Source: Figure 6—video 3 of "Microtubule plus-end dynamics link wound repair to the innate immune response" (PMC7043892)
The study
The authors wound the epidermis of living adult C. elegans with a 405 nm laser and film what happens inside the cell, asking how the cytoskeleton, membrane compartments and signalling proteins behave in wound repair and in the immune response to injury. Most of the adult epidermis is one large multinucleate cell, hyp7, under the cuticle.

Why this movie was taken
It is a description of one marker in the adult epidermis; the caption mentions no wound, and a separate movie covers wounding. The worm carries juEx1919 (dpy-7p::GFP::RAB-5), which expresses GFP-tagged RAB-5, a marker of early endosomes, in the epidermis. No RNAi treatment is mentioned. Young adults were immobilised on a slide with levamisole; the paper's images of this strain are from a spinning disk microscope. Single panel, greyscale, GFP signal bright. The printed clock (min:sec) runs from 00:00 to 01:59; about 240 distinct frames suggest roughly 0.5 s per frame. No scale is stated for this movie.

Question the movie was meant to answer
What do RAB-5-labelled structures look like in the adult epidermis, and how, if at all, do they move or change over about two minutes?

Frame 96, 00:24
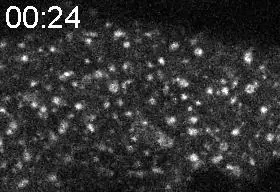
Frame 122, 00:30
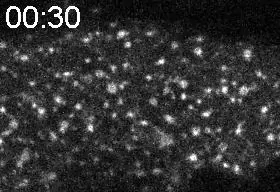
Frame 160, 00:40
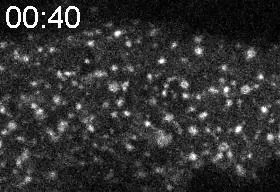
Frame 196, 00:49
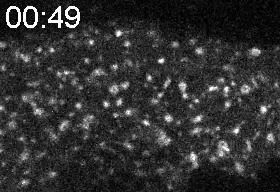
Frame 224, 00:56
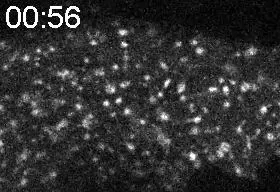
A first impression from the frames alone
One endosome keeps putting out a tail from the same side. Seen: a thin tail leaves the side of this endosome facing the upper right at 00:24-00:51, swings more upright at 00:54-01:04, is short or faint around 01:15-01:32, and is again clear on the same side at 01:39-01:42. The body turns from elongated to compact and bright meanwhile. Known: sorting endosomes can carry tubular domains where recycling machinery assembles. Inference: this endosome may have a stable tubule-forming site, or sit at a fixed cytoskeletal contact, from which tubules repeatedly grow. The notes follow the tail over seconds and not its return to one sector over more than a minute.

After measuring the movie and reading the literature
One endosome's tail points to a fixed spot
In the skin of a living worm, one early endosome showed a thin tail towards the same, nearly still, spot for about a minute and a half, as if held there rather than growing tails repeatedly; whether the tail is one continuous membrane is not settled.

What could not be tested comes first: one colour, one plane, no perturbation, and no other movie with the same marker at this speed. The anchor and the cause are unknown. The test of whether the tail is continuous came out mixed.

Early endosomes sort swallowed material, and thin tubules leaving them often carry material for recycling. The first reader saw one RAB-5 endosome put out a tail from the same side repeatedly. The tail and its side are real: its direction is 35-65 degrees in 7 of 7 blocks of 15 s from 15 s on. The repetition is not: signal in the tail sector stays above threshold in every frame from 18 to 106 s, and is no fainter at 75-92 s. The body does become compact.

For this one endosome the outer end is nearly still between 18 and 92 s while the body shifts more than twice as much along the same axis. The slope is 0.22-0.24, with an interval of 0.10-0.34, against 1.17 for a simulated rigid tail. This favours the reader's second idea, a fixed contact, over a tubule-forming site carried on the endosome. Evidence against a strictly fixed end: the slope is not zero, the end follows the body in 3 of 9 windows, and in y it varies as much as the body. At 93-97 s the body lurches left and the tail shortens from about 13 to 10 px for good.

Is it one tubule, or a dim still vesicle nearby? A model with a connecting line beats two blurred spots in 13 of 22 blocks of 4 s; in 9 of 22, mostly between 34 and 62 s, two spots suffice. I put a lasting tether at about 50% and a separate vesicle at about 35%. At 6-15 s another vesicle already has a line to the spot and then joins or overlaps the body; brightness does not prove fusion.

The behaviour is shown in 1 of 12 endosomes tested; 11 others gave no convincing second case. I claim nothing about epidermal endosomes in general.

The source paper describes static donuts in a reticular pattern exchanging with small vesicles. Fig 7 and Fig 8 supplement 1, which show RAB-5, mark no tails. Nearest paper opened: Chuang 2016, same marker, moving puncta. Endosomal tubules held or cut at ER contacts are known in cultured cells. What remains new is one measured case in worm epidermis.

Decisive test: follow many tailed endosomes with ER, microtubule or actin markers at 0.2 s or faster.

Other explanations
1. A dim, nearly stationary separate vesicle at the spot, joined to the body by blur for part of the time (about 35%). For: bead-plus-blur suffices in 9 of 22 blocks, mostly 34-62 s, and a bead is visible at 40-54 s. Against: a line is needed in 13 of 22 blocks, strongly at 18-34 s. A mixture of the two readings in time is also possible.

2. A tubule-forming site fixed on the endosome, with tubules growing again and again (the reader's first idea; about 8%). For: constant side; end follows body in 3 of 9 windows. Against: slope interval 0.10-0.34 excludes the rigid model's 1.17 for 18-92 s; no missing frames before 106 s.

3. Small vesicles repeatedly passing along a fixed track (about 6%). For: the paper reports exchange with small vesicles. Against: no moving streak in the kymograph at 0.5 s, though fast ones could be missed.

4. Artefact of drift, doubled frames, noise or scaling (about 1%). Against: checks in checks. The body is near saturation, the tail is not.

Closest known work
Nearest, opened at passages: PMC5053806 (Chuang 2016). Same GFP::RAB-5 in adult worm epidermis; motile puncta at 0.93-0.96 um/s both ways. No tail or fixed contact in the passages read.

Nearest for mechanism, opened at passages: PMC9806675, starved HeLa cells, SNX1 tubules tethered to ER subdomains, transiently. PMC5412567, human and mouse cells: SNX1 tubule durations and fates measured; ER contacts and spastin drive tubule fission, and loss lengthens tubule duration. PMC9274145: ER contact and actin at bud neck; excess actin stalls buds. All differ in cell and marker; none measures a tail end held still against a moving endosome in the passages read.

Also opened: PMC8219167, SNX-3 and recycling tubules, worm intestine.
Not opened beyond abstract or opening: PMC7239482, PMC7090928, PMC4071412. PMC3058345 (actin-stabilised endosomal microdomains) could not be opened: a lead only.

Left as new: one worm-epidermis RAB-5 endosome whose tail keeps a nearly still outer end for 74 s (18-92 s).

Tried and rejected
Fixed-end test on 11 other endosomes with the highest tail scores: no convincing second case. Slopes range from -0.49 to 2.17, with edge SD 1.86-4.26 px in 10 of 11; in the eleventh (y156, x192) edge SD 0.69 and body SD 0.70, slope -0.01. Many of these scores come from neighbours, so this does not show that tails elsewhere are free.
First survey counted neighbours (49 of 69 above 0.5 occupancy), rejected. Stricter survey ranks the target 2 of 46 but still counts neighbours, so no tail frequency is claimed.
Masked centroid depends on the body position; its high y slope is reported as adverse. ROI centroid: rigid simulation slope was -0.23 through window clipping, so slopes were dropped; SDs kept, including the adverse y SD.
Brightness sum around the merging: inconclusive. Persistence maps: no clear long strand through the spot. The long filament at x 248-262 is separate.
Earlier claim that the unbroken link argues strongly for continuity was weakened after the blur test.

